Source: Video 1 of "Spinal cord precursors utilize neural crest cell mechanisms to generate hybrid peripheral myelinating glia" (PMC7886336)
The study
The authors use live imaging, lineage tracing and mutants in zebrafish to ask where motor exit point (MEP) glia, a glial population associated with spinal motor nerve roots, come from and what controls their development, including the transcription factor foxd3.

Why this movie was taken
It shows a foxd3+/- larva, the heterozygous sibling used for comparison with foxd3-/- mutants. The line is foxd3:mcherry;olig2:egfp. foxd3:mcherry (a gene trap, apparently magenta here) labels MEP glia and neural crest-derived cells such as dorsal root ganglia and Schwann cells; olig2:egfp (green) labels motor neurons and their axons, oligodendrocyte lineage cells and, weakly, MEP glia. Single merged panel, live spinning-disc confocal, 40x water objective. Caption: 48 to 72 hours post-fertilization, one image every 15 min, played at 10 frames per second; the file repeats frames. A white arrowhead seen in the first frame is probably the caption's "arrow" for MEP glia. No printed clock or scale bar; orientation is not stated.

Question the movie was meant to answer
Where are foxd3+ cells relative to the spinal cord and olig2+ motor axons over this period, and does their position change?

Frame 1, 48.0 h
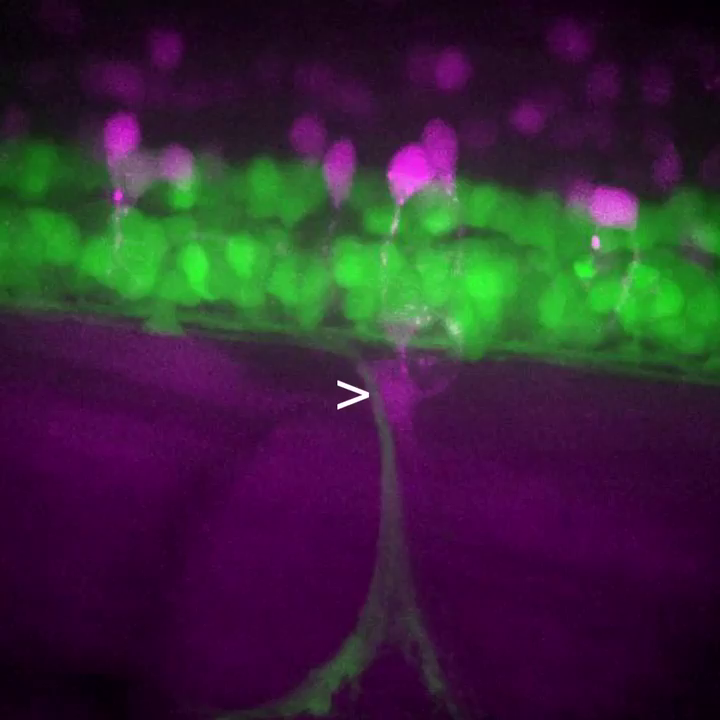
This is a trunk segment where spinal motor axons cross from the central to the peripheral nervous system. The olig2:egfp cells form a dense band in the ventral spinal cord, made up of motor neurons and oligodendrocyte lineage cells. Their axons leave through a motor exit point and gather into one nerve that runs between the muscle blocks, already long and forked distally at 48 h.

In zebrafish generally, MEP glia settle at this boundary, myelinate the motor root and keep oligodendrocyte lineage cells from leaving the cord. Where they come from is the question here. Other work places their origin in the ventral cord, with foxd3 on by about 46 h and exit around 50 h (PMC6190867). This heterozygote supplies the comparison for foxd3 loss.

A foxd3:mcherry+ cell or small cluster already lies just outside the cord beside the nerve, next to the arrowhead. A thin foxd3+ neck joins it across the cord's edge to a fan of signal over the ventral cord, beside a looped foxd3+ outline. This would suit MEP glia that have recently squeezed out, but a dorsal root ganglion cell beside the cord could overlap in projection, and one frame cannot show which way it travelled. The brighter foxd3+ cells above the olig2+ band, some with fine processes descending through it, are probably interneurons rather than migrating glia.

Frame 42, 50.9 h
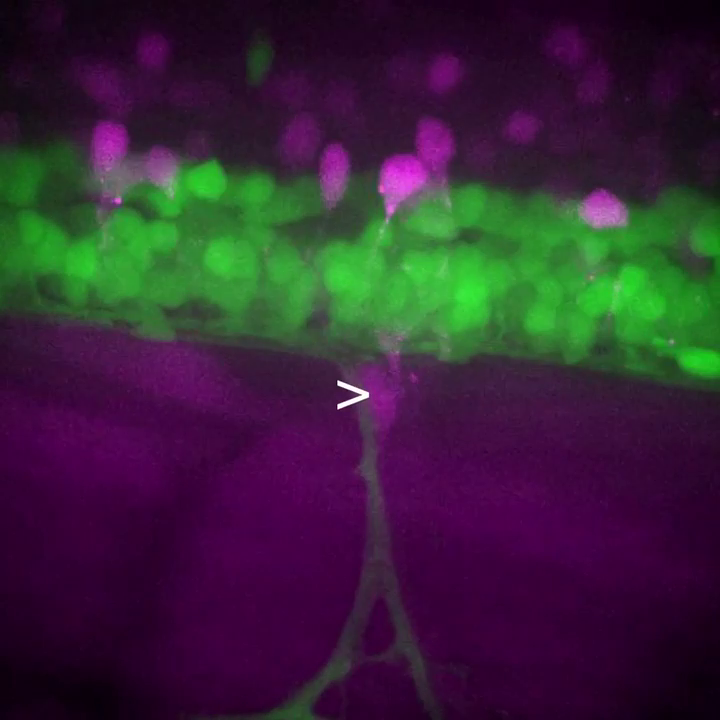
The foxd3+ cells at the exit point hold their position while olig2+ cells rearrange inside the cord. Over about three hours the foxd3+ cluster changes shape, rounding up around 49.4 h and lengthening again, but stays against the proximal nerve; its slight shift matches the drift of the whole tissue. Its foxd3+ neck still spans the cord's edge. Of the looped outline beside it, the part outside the cord has faded to a few specks, through retraction or loss of focus, while an arc over the ventral cord remains. No foxd3+ soma is seen crossing the edge, so the neck is the only visible link between the two sides.

Within the cord, an olig2+ cell appears above the band from 49.9 h and moves further dorsally, and a bright one leaves its ventral place around 50.4 h, perhaps reappearing at the band's top by 50.5 h. These are probably oligodendrocyte progenitors dispersing, as expected at this age. None leaves along the nerve.

Distally, the webbed fork resolves into two axon branches joined by a thin bridge, probably as axons bundle and side branches remodel.

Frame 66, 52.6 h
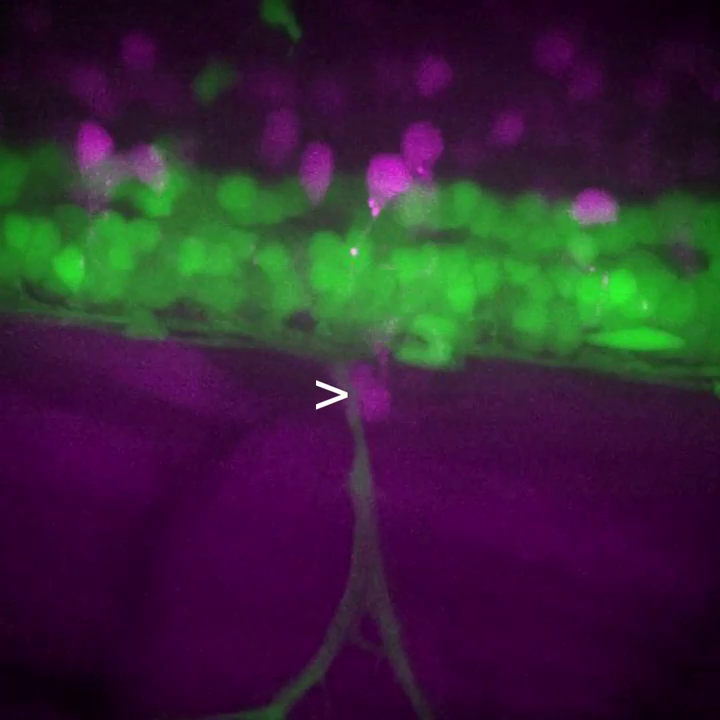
The foxd3+ cluster stays parked at the exit point while olig2+ cells become more mobile inside the cord. The cluster rounds up slightly, but its shift matches the tissue drift and no foxd3+ soma crosses the cord's edge. This suggests a settled population, without showing how it arrived.

The olig2+ cell at the top of the band stretches dorsally by 51.8 h and loses its compact outline. By 52.6 h an olig2+ cell lies above the band, possibly the same one, while the earlier dorsal cell has climbed further behind a trailing process. Ventrally, a spindle-shaped cell advances along the cord's lower edge toward the exit point, and another bright cell appears beside that point at 52.0 h, becoming C-shaped by 52.6 h. These are probably oligodendrocyte progenitors, and none enters the nerve.

A foxd3:mcherry bead appears on an interneuron's descending process at 51.5 h and stays put, perhaps a vesicle or reporter aggregate. Distally, the axon bridge thins.

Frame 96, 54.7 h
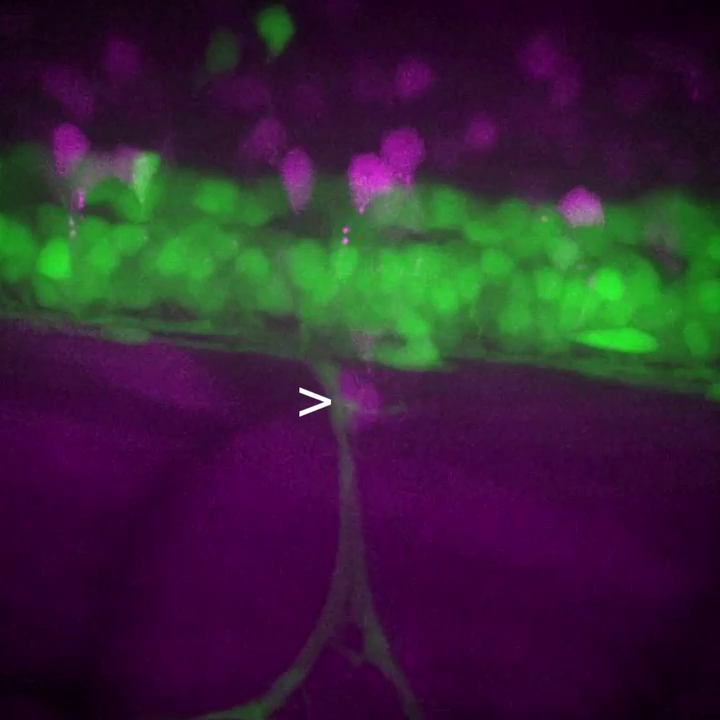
The foxd3+ cells hold their place at the exit point: their shift again closely follows that of the nerve, no soma crosses the cord's edge, and the thin foxd3+ neck still links them across it. By 54.4 h, and more clearly at 54.7 h, a thin, weakly olig2+ process reaches sideways from the nerve past the cluster. It could be a motor axon side branch or an MEP glial process, since these glia express olig2:egfp weakly.

Inside the cord, the most dorsal olig2+ cell stops climbing, rounds up, and trails a long fine process that is much shorter by 54.7 h. The fainter cell beside it moves dorsally. At the band's top, another olig2+ cell sends out a slender process around 54.0 h, then becomes a compact wedge by 54.7 h, consistent with a progenitor probing before it moves. The ventral spindle cell has stalled, and the C-shaped cell fills in.

The foxd3:mcherry bead on the interneuron's descending process, parked for about two hours, gives way from about 53.5 h to beads nearer the soma. This favours transported vesicles, although focus could contribute.

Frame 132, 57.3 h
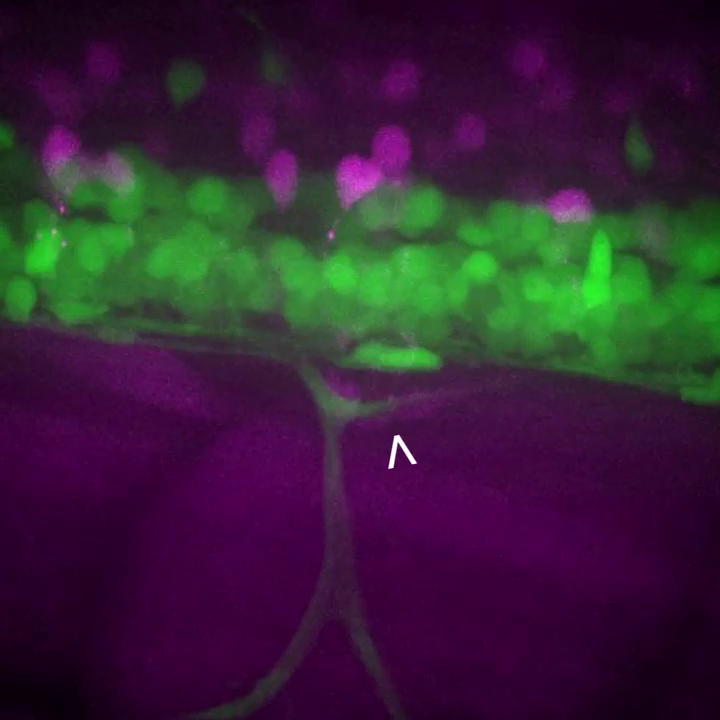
The foxd3+ population at the exit point changes its arrangement for the first time, separating into a part that stays at the root and a part that moves out along a side branch. The neck that joined the cluster to the cord fades and is no longer traceable by 56.2 h. The cluster then stretches along the underside of the weakly olig2+ process at 56.4 to 56.8 h, and by 57.3 h a spindle-shaped foxd3+ body lies further out, where the authors add a second arrowhead at 56.9 h, while a smaller patch remains between nerve and cord. Probably one glial cell migrates out of a cluster, although division or a single stretched cell would look similar. Either way, the movement is peripheral. The olig2+ process itself lengthens by 55.6 h, draws back around 56.4 h, then becomes longer and thicker at its base by 57.3 h. It lies beside the foxd3+ body rather than filling it, so it may be a motor axon branch or another glial process.

Inside the cord, the C-shaped olig2+ cell flattens along the ventral edge without exiting. The stalled spindle cell shortens by 56.0 h and leaves its place by 56.4 h, while a bright cell above it stretches dorsally. The spindle may have moved up into it, but the sampling cannot settle this. Distally, the axon bridge is gone.

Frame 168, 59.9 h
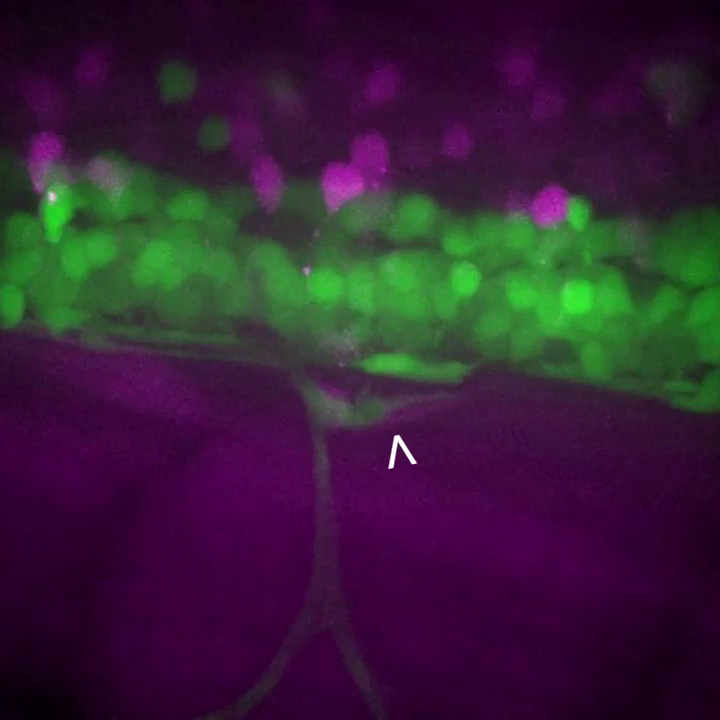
The two foxd3+ bodies outside the cord now keep their places: one patch sits in the angle between nerve and cord, and a spindle lies further out along the branch through 59.9 h. The outward move has therefore stopped, as if a glial cell had taken up a new site. The weakly olig2+ branch gains a swelling near its base, visible as a bump at 57.7 h and rounded like a soma by 59.9 h, while its tip extends around 58.6 h and then shortens. The swelling is poor in foxd3:mcherry and falls between the two foxd3+ bodies, so it could be a separate cell, such as MEP glia with weak foxd3, or a varicosity of an axon branch. Foxd3+ specks at 59.4 h lie on a faint patch just inside the exit point, where the neck used to enter. They are too small for a crossing soma and could be a residual process or debris.

Inside the cord, the stretched bright "cell" was at least two: a spindle pulls away dorsally from a stationary soma, reaches the band's top by 58.6 h behind a trailing process, and rounds up beside a foxd3+ cell. This fits a migrating progenitor passing a neighbour, although a division is possible. The flattened olig2+ cell at the ventral edge extends a fainter tail and shifts away from the exit point, still inside the cord.

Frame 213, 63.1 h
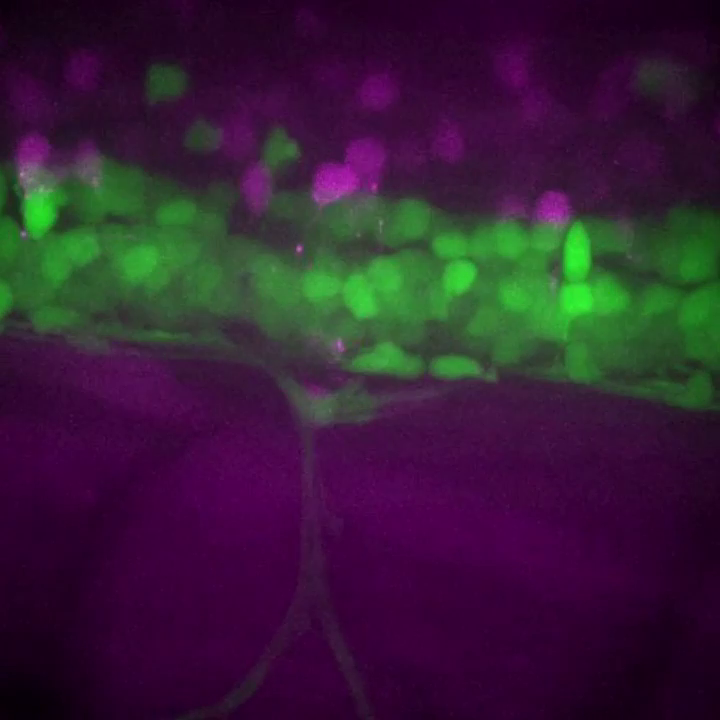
The peripheral cells remain outside the cord but change shape: by 61.5 h the rounded, weakly olig2+ swelling has spread into a splayed base with several processes. The foxd3+ root patch stays in the angle with the nerve, partly overlapped by the olig2+ base, and the outer foxd3+ body becomes a longer, dimmer streak along the branch. This fits glia exploring around the root while the foxd3+ cells hold their two sites, though axon branches could contribute. The foxd3+ specks just inside the exit point recur through 63.1 h. They are still too small for a soma and could be a process or debris.

Inside the cord, the olig2+ spindle reverses, descending from the band's top by 60.9 h to sit against the stationary soma, so its climb was not committed dorsal dispersal. The ventral olig2+ cell resolves into two bodies from 60.4 h; either its tail was a second cell or it divided. One briefly extends a dorsal process at 61.5 h. Another olig2+ cell sharpens above the band, probably a faint dorsal cell descending into focus. None exits.

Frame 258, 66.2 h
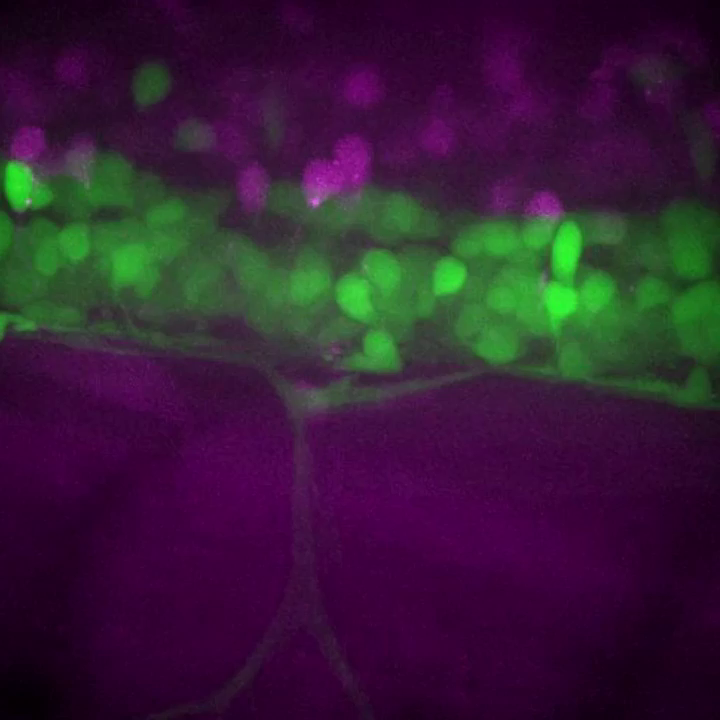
The peripheral branch extends along the outside of the cord while one olig2+ cell near its tip withdraws deeper into the cord. The branch's splayed base resolves into one main arm, which lengthens from 63.6 h and meets the cord's ventral edge by about 64.3 h, then holds there. This fits an MEP glial cell consolidating one of several exploratory processes, although an axon could lie inside. Foxd3:mcherry persists at the nerve angle and as a faint streak along the arm, and no foxd3+ soma crosses the edge.

Inside the cord, the two ventral olig2+ bodies behave as separate cells. The farther one leaves the edge between 63.6 and 64.1 h, trails a foot at the arriving tip until about 64.5 h, and rounds up among the motor neurons by 65.2 h; the nearer one gradually humps dorsally. In other work, oligodendrocyte progenitor processes that sample the nerve through the exit point retract on touching MEP glia (PMC4181976). This cell moves within the cord, at a distance from the exit point, so the same response is only a guess, and overlap in the image leaves contact unproven. The olig2+ spindle stays against its neighbour.

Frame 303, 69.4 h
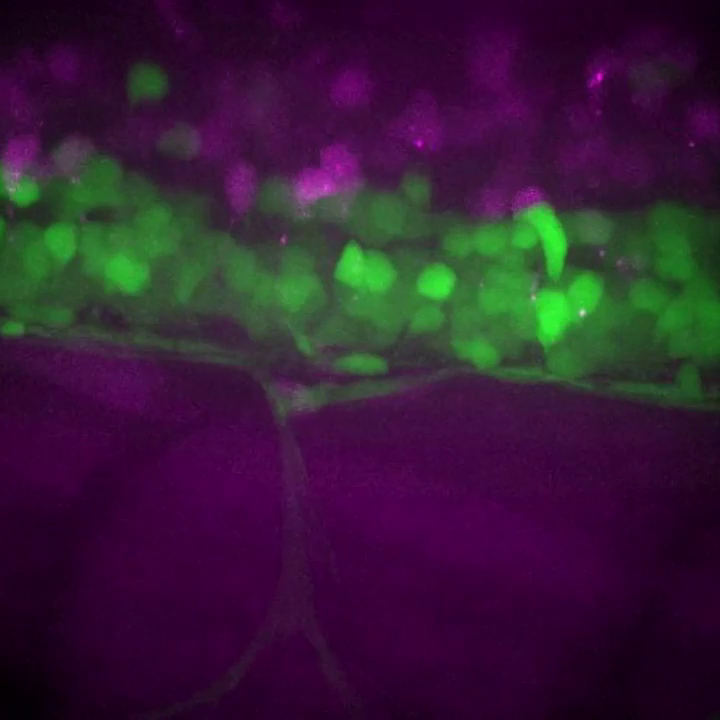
The glial arrangement at the exit point stays stable while the olig2+ cells behind it remain restless but confined. The weakly olig2+ branch stays against the cord's ventral edge, foxd3:mcherry persists in its angle with the nerve and very faintly along the branch, and no foxd3+ soma crosses. This suggests that the process has settled rather than still exploring.

Just inside the cord, the olig2+ cell that humped dorsally flattens back along the edge by 66.5 h and stays there. A second cell, possibly the one that withdrew, elongates toward the edge near the branch's tip from about 67.3 h, then shortens. Both weaken the case for lasting repulsion, though neither exits.

The olig2+ spindle lengthens dorsally again, its top bending beside a foxd3+ cell while a thin foot stays near the stationary soma. Another olig2+ cell edges dorsally past its neighbour. Both look like progenitors probing crowded tissue. From about 68.2 h a fine olig2+ process, of unclear origin, points toward the exit point. Distally, a faint olig2+ process hangs beside the nerve, probably an axon side branch.

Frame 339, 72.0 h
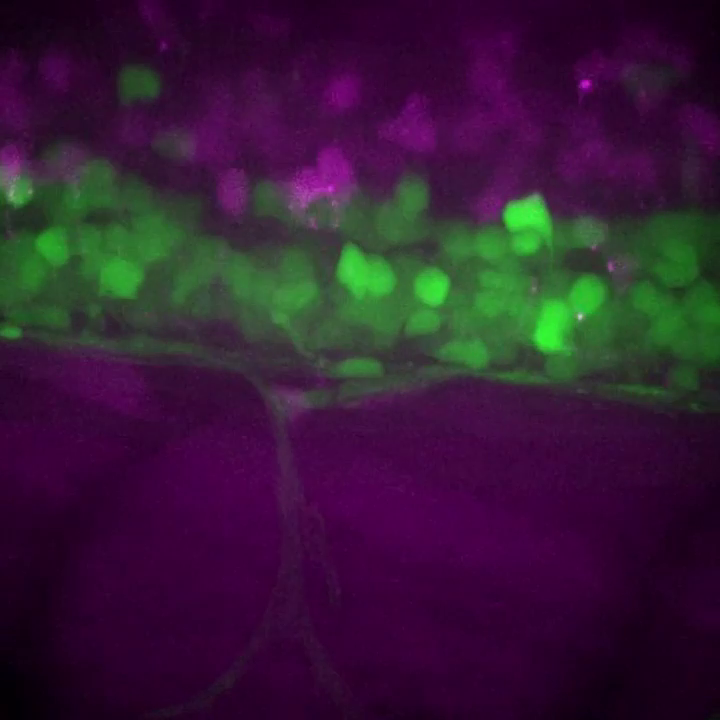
The olig2+ spindle now completes the dorsal move it had reversed earlier. Its cell body swells at the bent top from about 70.7 h while the tail thins, leaving a compact soma with a fine trailing process by 72.0 h. This looks like a progenitor pulling its contents into the leading end. Its former neighbour stays put, drawing in its ventral foot and becoming blocky. Near the branch's tip, another olig2+ cell flattens along the cord's edge from 71.1 h, and none exits.

Outside, foxd3:mcherry persists in the nerve angle and the weakly olig2+ branch still lies against the cord. The faint process beside the distal nerve gains contrast from about 69.8 h, probably an axon side branch, though a glial process or focus could explain it.

Across the 24 hours, foxd3+ cells lose their neck into the cord and rearrange outside it, but no soma visibly crosses the edge. Because they were already outside at 48 h, this does not separate a central from a neural crest origin. Other work derives MEP glia from the ventral spinal cord (PMC6190867; PMC12873578).

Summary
Motor axons leave the ventral spinal cord at an exit point where peripheral glia normally take over support of the nerve and keep oligodendrocyte lineage cells inside. At 48 h this larva already has a long motor nerve and a foxd3+ cluster beside its root, probably MEP glia, joined across the cord's edge by a thin foxd3+ neck. The cluster holds its place until about 55 h, and the neck fades by 56.2 h. The foxd3+ mass then separates: by 57.4 h a spindle-shaped body has moved out along a side branch while a patch stays at the root, and both sites persist, dimming, to the end. The weakly olig2+ branch, seen from 54.4 h, carries a foxd3-poor swelling at 59.9 h, splays by 61.5 h, and meets the cord's ventral edge by about 64.3 h, where it stays. This looks like glial rearrangement and settling, although an axon branch may contribute. Within the cord, probable oligodendrocyte progenitors climb, reverse, and flatten near the exit point, but none visibly enters the nerve. The distal axon branches also remodel.

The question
The foxd3+ cells thought to be MEP glia lie just outside the cord, against the proximal motor axons, from 48.0 h. Their position does change, but peripherally: one body shifts along the side branch between 56.4 and 57.4 h and another stays in the nerve angle. Other foxd3+ cells, probably interneurons, stay inside the cord. In the companion foxd3-/- movie, by contrast, a large foxd3+ body stays inside the cord above the exit point, with only a small patch outside. No foxd3+ soma visibly crosses the edge here, but the cells were outside at the start, so the movie cannot test their origin. Other work derives MEP glia from the ventral spinal cord (PMC6190867; PMC12873578), and the neck at 48 to 55 h would fit a recent exit. The fading signal prevents following one soma throughout, so migration, division and stretching remain hard to separate.

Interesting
1. The foxd3+ neck into the cord disappears (by 56.2 h) just before the cluster separates (56.4 to 57.4 h). Letting go of the cord may free a glial cell to move along the nerve root. The order is fairly clear, the causal link a guess, and focus could hide the neck. A membrane label for single MEP glia, viewed in cross-section, would test it.

2. One probable progenitor climbs by 58.6 h, descends by 60.9 h, then moves dorsally again by 72.0 h. Its path may depend on contacts with neighbours rather than a steady dorsal cue. The reversal is fairly clear, its cause unknown. Sparse progenitor labelling, faster volumetric imaging and ablation of its neighbour would help.

3. No olig2+ soma enters the nerve here, whereas in the foxd3-/- movie a bright olig2+ cell sits over the exit point and later lies outside along the nerve. Missing peripheral glia may open the boundary, as when MEP glia are ablated (PMC4181976), but this is one nerve of each kind. Counting exits across many nerves and restoring foxd3 in MEP glia would test it.

